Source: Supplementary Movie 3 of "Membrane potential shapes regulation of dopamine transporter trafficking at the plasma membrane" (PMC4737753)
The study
The authors ask whether a cell's membrane potential affects the amount of dopamine transporter (DAT) at the cell surface, using HEK cells and cultured mouse midbrain neurons.

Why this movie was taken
It tests hyperpolarization in a neuron without a patch pipette. A primary ventral midbrain neuron from a newborn mouse (7-9 days in culture) expresses DAT tagged with cyan fluorescent protein (CFP-DAT) and the light-driven proton pump archaerhodopsin (Arch-YFP), which hyperpolarizes the cell under 590 nm light. The neuron is imaged by TIRF microscopy (60x, 37 °C), which shows only fluorescence within about 70 nm of the glass, so the grey signal is tagged DAT at or near the basal membrane. One panel, before, during and after light, which is delivered between frames. Action potentials and receptors were blocked. Images in this study were taken every 5-10 s; the exact interval here, the scale and the light-on frames are not marked. The caption also once calls the tag RFP; CFP is taken as correct.

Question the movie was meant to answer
Does the DAT signal near the membrane change when the neuron is hyperpolarized by light, and what happens when the light is turned off?

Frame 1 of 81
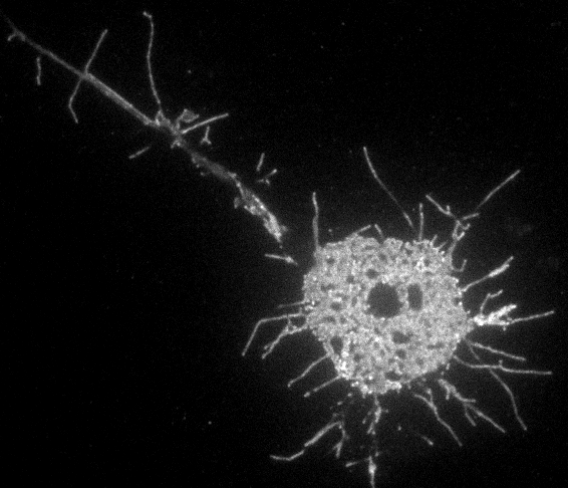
This midbrain neuron carries CFP-tagged dopamine transporter (DAT) in the membrane pressed against the glass. DAT uses the sodium gradient, with chloride, to bring dopamine back into the cell. Each cycle moves net positive charge inward, so membrane potential is known to affect its transport rate; the question here is whether voltage also sets how much DAT sits at the surface. Arch, when lit, pumps protons out and hyperpolarizes the cell, and with action potentials and receptors blocked, spiking and receptor signalling should contribute little.

At the start, presumably before light, the soma holds abundant DAT across its footprint, in a fine mottled pattern with brighter spots near the edge. Those spots could be membrane clusters, folds or vesicles just beneath the membrane, which TIRF alone cannot separate. The round dark gaps are probably places where the membrane arches away from the glass, beyond the evanescent field, rather than patches lacking DAT. DAT also fills many thin, filopodia-like protrusions and one long neurite, whose break near the soma probably marks a stretch lifted off the glass. This is the baseline: a later change could reflect DAT trafficking, but also altered adhesion or CFP brightness.

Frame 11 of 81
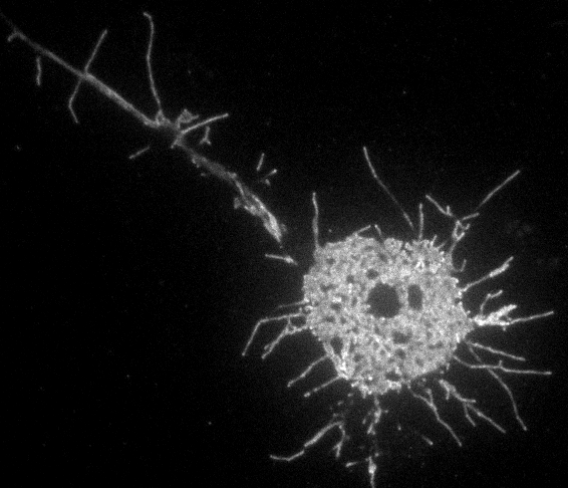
The neuron holds its DAT near the glass at a roughly steady level over these ten frames, about 50-100 s if the study's usual interval applies. The soma and neurite show no clear gain or loss of signal, so neither CFP bleaching nor spontaneous DAT trafficking is shifting the baseline much. That need not mean DAT is static: in other work it diffuses in the membrane and cycles through endosomes, and balanced delivery and removal would look the same. The fine mottling on the soma varies only slightly from frame to frame.

The membrane's contact with the glass is also stable, since the large gaps under the soma keep their shape and position. The thin protrusions barely move, whereas active filopodia typically extend or retract within a minute or so; these are probably well anchored, and some may be retraction fibres. If light-driven hyperpolarization has already begun, it has produced no obvious DAT response yet.

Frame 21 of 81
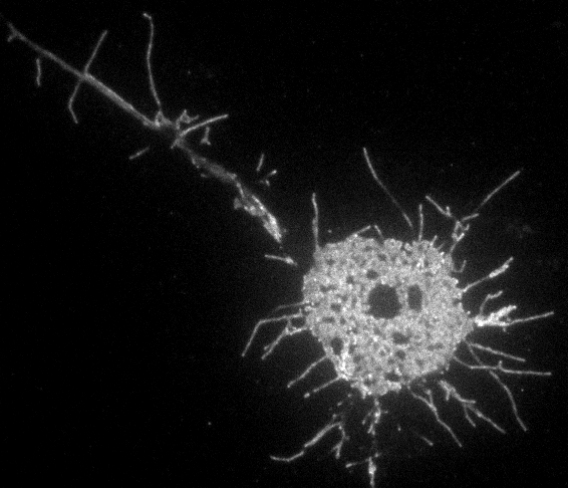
The neuron is still holding its basal DAT pool steady, now about 100-200 s into the recording if the study's usual interval applies. Soma, neurite and protrusions show no sustained gain or loss of signal, and the larger gaps where the membrane arches off the glass are unchanged. The fine mottling on the soma softens and sharpens slightly, but it reverses, so a small focus change explains it better than DAT redistributing.

The brightest patches, at the lower edge of the soma and at the base of one thick protrusion, have stayed in place throughout. This makes mobile vesicles an unlikely source for them and favours membrane folds or anchored DAT clusters.

Arch is known to shift voltage within a second or so of illumination, so if the light were already on, the delay would lie in DAT's response rather than in the pump. More simply, the neuron is probably still in its pre-light baseline.

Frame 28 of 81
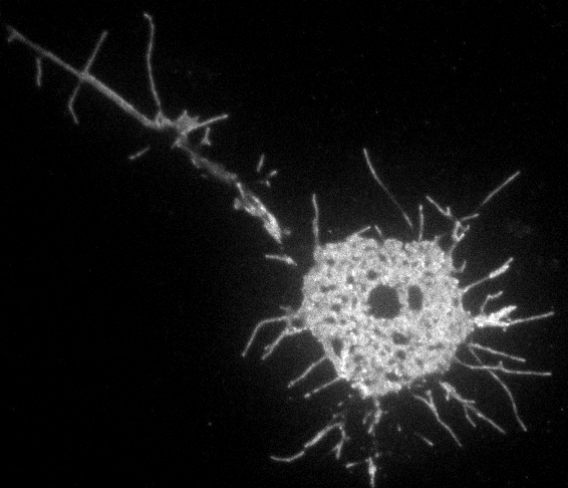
The neuron now gains DAT signal near the glass. The soma starts to brighten just after frame 21 and by frame 28 stands about 9% above its earlier level, well beyond the baseline flicker of 1-2%. The neurite and thin protrusions rise with it, by roughly 6-8%, so this is a cell-wide change rather than a somatic one. Light-driven hyperpolarization bringing DAT to the membrane is a possible trigger, but brighter CFP or stronger illumination would also lift every part together. Defocus is unlikely to be the cause, since most of the rise comes while the fine mottling is still sharp and only the last frame softens. The large gaps keep their outlines, which argues against extensive new adhesion.

Separately, the neurite grows or lowers a small sheet of membrane at its branch point, filling the space between fine processes, and a smaller patch appears where protrusions leave the side of the soma. These look like local veils, probably actin-driven, so their new signal reflects membrane reaching the glass rather than denser DAT.

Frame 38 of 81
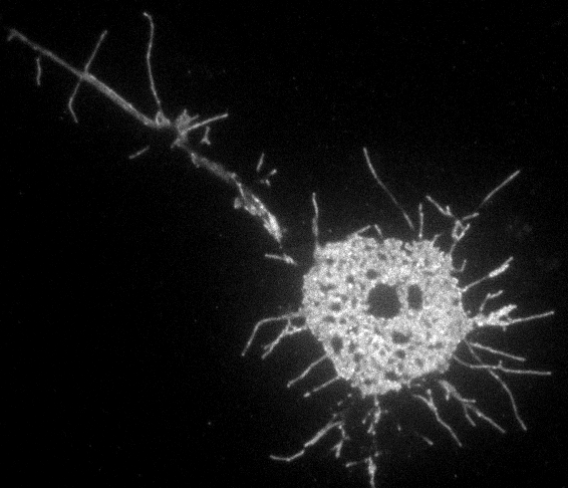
The soma's DAT gain near the glass levels off: it peaks about 11% above the starting level near frame 36 and stands near 10% at the end, so it looks like a shift to a new plateau rather than a sustained climb. The neurite and protrusions share the plateau at a lower level, roughly 3-7% above their start, and begin to slip at its end. If hyperpolarization has begun, the neuron has answered with a modest change; DAT delivery, brighter CFP and a slight change in membrane-to-glass distance all remain possible.

The bright streak and patch along the lower edge of the soma, which had held until now, fade over the first half of the interval and merge into the surrounding mottling. A membrane fold flattening, or a DAT cluster dispersing sideways, would do this without changing the total much.

The small veils at the neurite branch point and beside the soma persist for most of the interval, then pull back or lift by its end, partly reopening the space between the fine processes. That reversal fits transient, probably actin-driven ruffling better than DAT delivery. The large gaps under the soma stay put, so its main adhesion is unchanged.

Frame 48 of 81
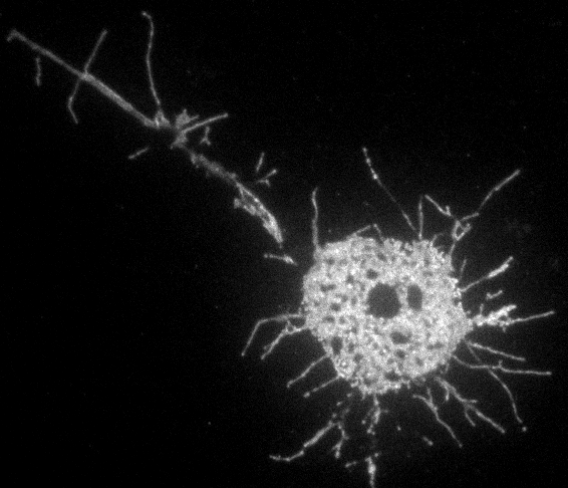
The soma and its processes now part ways. The soma holds its DAT signal near the glass at about 9% above the starting level, while the neurite and thin protrusions slip back to where they began. The soma may keep DAT that the processes lose, or its membrane may lie closer to the glass.

The thin protrusions also change shape together. Around frames 42-44 many of them, smooth until now, take on fine beads along their length, and most of these soften again by frame 48. A shared, brief, reversible beading suggests a passing change in membrane tension, cell volume or actin support; in other neurons, osmotic and membrane-mechanical treatments alter such pearling (PMC11706780). The long protrusion above the soma goes further, ending with bright beads on a thinner shaft, and one at the lower right leaves an isolated spot at its tip. Pearling of the membrane tube or partial lifting off the glass is likely.

At the same time the soma gathers bright puncta into a small ring-like patch at its lower left edge. Membrane folding, DAT clustering or vesicles held under the membrane could each do this. The large gaps stay fixed, so the main adhesion is intact.

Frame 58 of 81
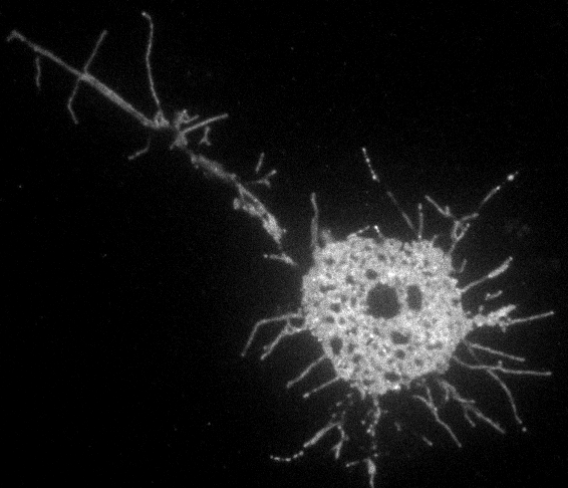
The neuron starts to lose DAT signal near the glass. The soma drops from about 9% to 4% above its starting level, mostly after frame 55, and the neurite and protrusions fall to about 4-9% below theirs. Light going off and DAT leaving the membrane could begin this way, but so could membrane lifting or less illumination. The main gaps stay put.

The clearest local change is in the thin protrusions, where more DAT-bearing membrane gathers into lasting beads. At about the same time, the process at the lower left breaks into a row of dots near its end and the one at the upper right gains a bright bead near its tip as the adjoining shaft thins. The long protrusion above the soma loses continuity mid-shaft. Bright beads beside dim shaft suggest redistribution of existing membrane and DAT, probably pearling as actin support or membrane tension changes, though partial lifting could add gaps. Neighbouring protrusions stay smooth, so a local cause fits these lasting beads better than voltage alone; light stress is possible.

The soma's ring-like patch weakens, a small veil appears at its upper left edge, and a side process near the neurite branch regains a faint link, probably membrane reaching the glass.

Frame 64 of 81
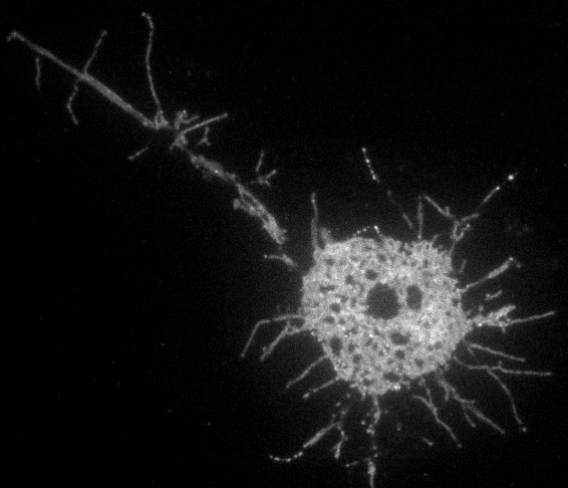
The neuron is losing DAT signal near the glass throughout these six frames (about 30-60 s at the study's usual interval). The soma falls by about 8% and ends some 5% below its starting level, so the earlier gain is gone; the neurite and protrusions fall too, to about 11-18% below theirs. DAT moving inward after light-off could contribute, but the whole-cell fall also fits less CFP signal or membrane easing away from the glass. Steady CFP bleaching alone fits poorly, because the neuron lost almost nothing during its long baseline. The main gaps keep their size.

One area of the soma, on the side away from the neurite, falls less than the rest and starts to stand out as a brighter patch. Membrane settling closer to the glass there, or DAT held locally, could explain it.

The fine processes keep changing locally. A short protrusion above the soma reaches, or nearly reaches, its neighbour's tip by the end, by growing or by lowering onto the glass. The long protrusion beside it loses still more of its mid-shaft, and side branches on the distal neurite become patchier, consistent with continued pearling or lifting. The faint link near the neurite branch disappears again, so its return was transient contact rather than lasting DAT delivery.

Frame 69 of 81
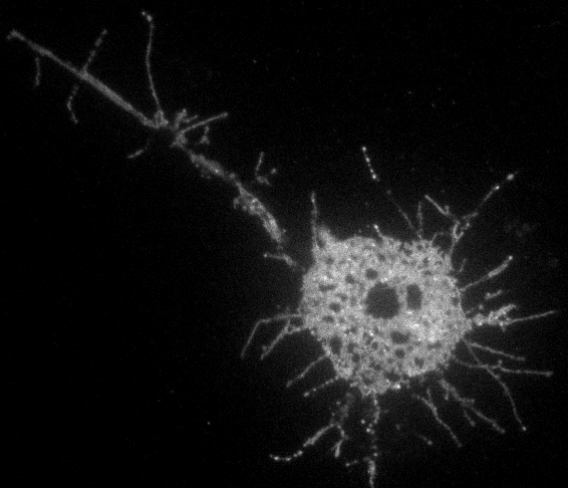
The neuron loses DAT signal near the glass faster than at any other time so far. The soma drops about 9% in five frames, to some 13% below its starting level, and the neurite and protrusions reach about 21-26% below theirs. The fall therefore passes the baseline instead of returning to it, so a simple return of recruited DAT to internal stores cannot account for all of it. The fine mottling stays sharp, which argues against defocus. Dimmer illumination, CFP loss or membrane rising slightly off the glass remain possible, and the large gaps keep their outlines. The bright patch on the side of the soma away from the neurite dims less than its surroundings, so the loss is not perfectly even.

At the soma's upper left corner, the neuron fills in its small veil beside the protrusion, probably by actin-driven spreading or settling of membrane onto the glass. The dotted process along the top edge loses all but its short, bright-tipped part.

The row of dots on the lower left process persists, while the upper right tip bead dims abruptly at the end. The long protrusion above the soma regains a faint shaft reaching to its base. The short protrusion beside it withdraws from its neighbour's tip, making that contact transient.

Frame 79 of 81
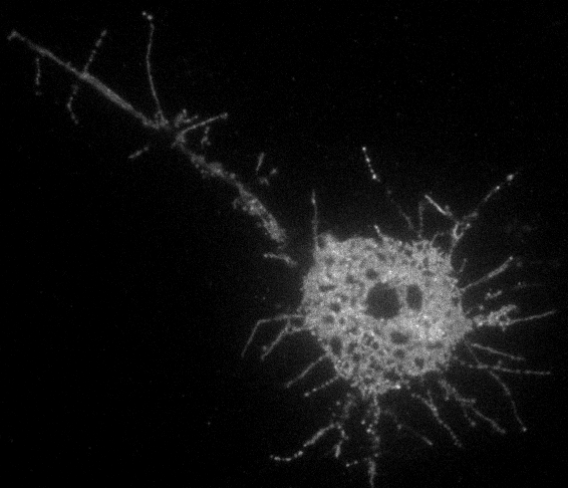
The neuron's DAT signal near the glass keeps falling, though less than half as fast as just before. The soma ends about 21% below its starting level and the neurite and protrusions about 33-36% below theirs. DAT returning to internal stores after light-off could contribute, but it need not be the only cause: the whole cell dims, and CFP loss, dimmer illumination or membrane rising off the glass would do that too. The mottling stays sharp, so defocus is unlikely. No abrupt internalization is visible, and the large gaps keep their outlines.

The fall is not uniform. The process whose tip the short protrusion had approached brightens by about a fifth just after frame 69 and stays bright, and the patch on the side of the soma away from the neurite still dims less than its surroundings. Local membrane contact or DAT content therefore changes on top of the general loss.

The pointed veil at the soma's upper left draws back into a compact, rounded lobe, probably as its actin support retracts or its edge lifts. Fine beading becomes more widespread on the neurite's side branches and on several lower right processes, while one below the soma becomes traceable for more of its length.

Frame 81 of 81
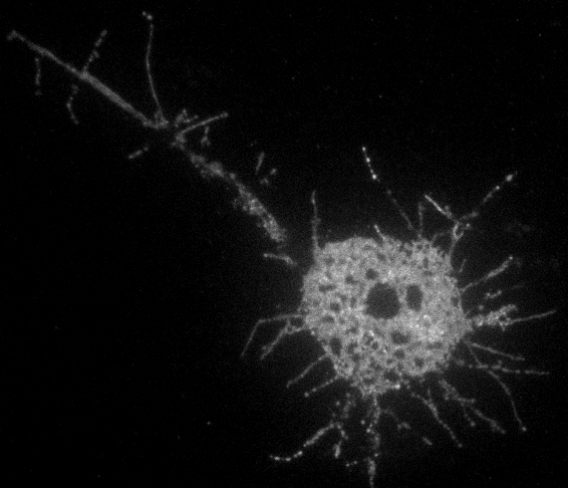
The neuron ends the recording with about four-fifths of its starting somatic DAT signal near the glass: over these last two frames the soma and neurite change no more than frame-to-frame flicker, and the large gaps keep their outlines. The rounded lobe at the soma's upper left corner flattens into the cell edge, probably as its actin support retracts or the membrane lifts. A thin process below the soma, continuous until the frame before, now leaves a small patch and a detached-looking tip, so its shaft has probably pearled or partly lifted off the glass.

Taken together, the whole cell gained signal early on, the soma by about 11% and its processes by less. The soma held its gain longest, then every part lost it and fell past its start, the soma to about 22% below and the neurite and protrusions to about 33-38% below. The rise and its reversal fit DAT recruitment by hyperpolarization, but the light times are unmarked, and a fall beyond baseline needs something more, such as CFP loss, dimmer illumination or membrane lifting. The lasting beads in the protrusions look local and separate, though a brief beading around frames 42-44 was shared by many.

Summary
DAT, which recovers dopamine using the sodium gradient, sits in the neuron's basal membrane and may also occupy vesicles just above it; TIRF reports both. Arch should hyperpolarize the neuron when lit. Times assume 5-10 s per frame.

Through frame 21 (about 100-200 s), the soma, neurite and protrusions hold a steady DAT signal. Then the whole cell brightens: by frame 28 (about 135-270 s) the soma has gained about 9%, and the neurite and protrusions 6-8%. The soma peaks at about 11% near frame 36 and still holds 9% at frame 48 (about 235-470 s), while the neurite and protrusions slip back to their start. From about frame 56 (about 275-550 s) every part falls, fastest up to frame 69, then more slowly. By frame 81 (about 400-800 s) the soma is about 22% below its start and the neurite and protrusions 33-38% below.

Meanwhile, small membrane veils come and go. Many protrusions bead briefly around frames 42-44, and some then bead or break up for good. The large gaps under the soma persist, so its overall adhesion pattern changes little.

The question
The movie answers this partly. DAT signal near the membrane rises by about a tenth from just after frame 21, holds in the soma, and falls from about frame 56. This order fits hyperpolarization reversibly increasing DAT near the membrane, and the two turns are probable places for light-on and light-off. But those frames are unmarked, so neither change can be tied to voltage, and the fall passes well below baseline, so it is not just recruited DAT leaving. Focus explains neither change well, because the fine mottling stays sharp as each begins. Steady bleaching does not fit a flat baseline followed by a late, sudden fall. Changed illumination, membrane-to-glass distance and altered CFP brightness remain possible: in other cells, CFP brightens by about 10-15% after YFP-exciting light (PMC3072413), as large as this rise, although 590 nm was not the light tested there. One neuron without an Arch-free control cannot separate these, and TIRF cannot distinguish inserted DAT from vesicles beneath the membrane.

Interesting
First, many smooth protrusions bead together around frames 42-44, most soon recover, and a few, especially above the soma and at its lower left, keep large beads (frames 48-81). Tension, cell volume or actin changes could cause pearling. I am confident of the beading, not its cause. Imaging a membrane dye and actin, with and without Arch or light, would test light damage and voltage.

Second, all parts brighten together at first, but the soma keeps its gain longer than the neurite and protrusions and later loses less. The soma may hold more DAT in reserve, or simply lie closer to the glass. Confidence is high for the difference, low for the reason. A membrane marker imaged alongside surface-only, pH-sensitive DAT would separate these.

Third, from about frame 64 to the end, the side of the soma facing away from the neurite keeps a patch that dims less than the rest, ending about 12% brighter relative to the soma than at the start. DAT could be clustering or held in vesicles there, or membrane could be settling locally. I am fairly sure of the patch, unsure of its meaning. Endosome markers, a membrane dye and photobleaching recovery would test this.

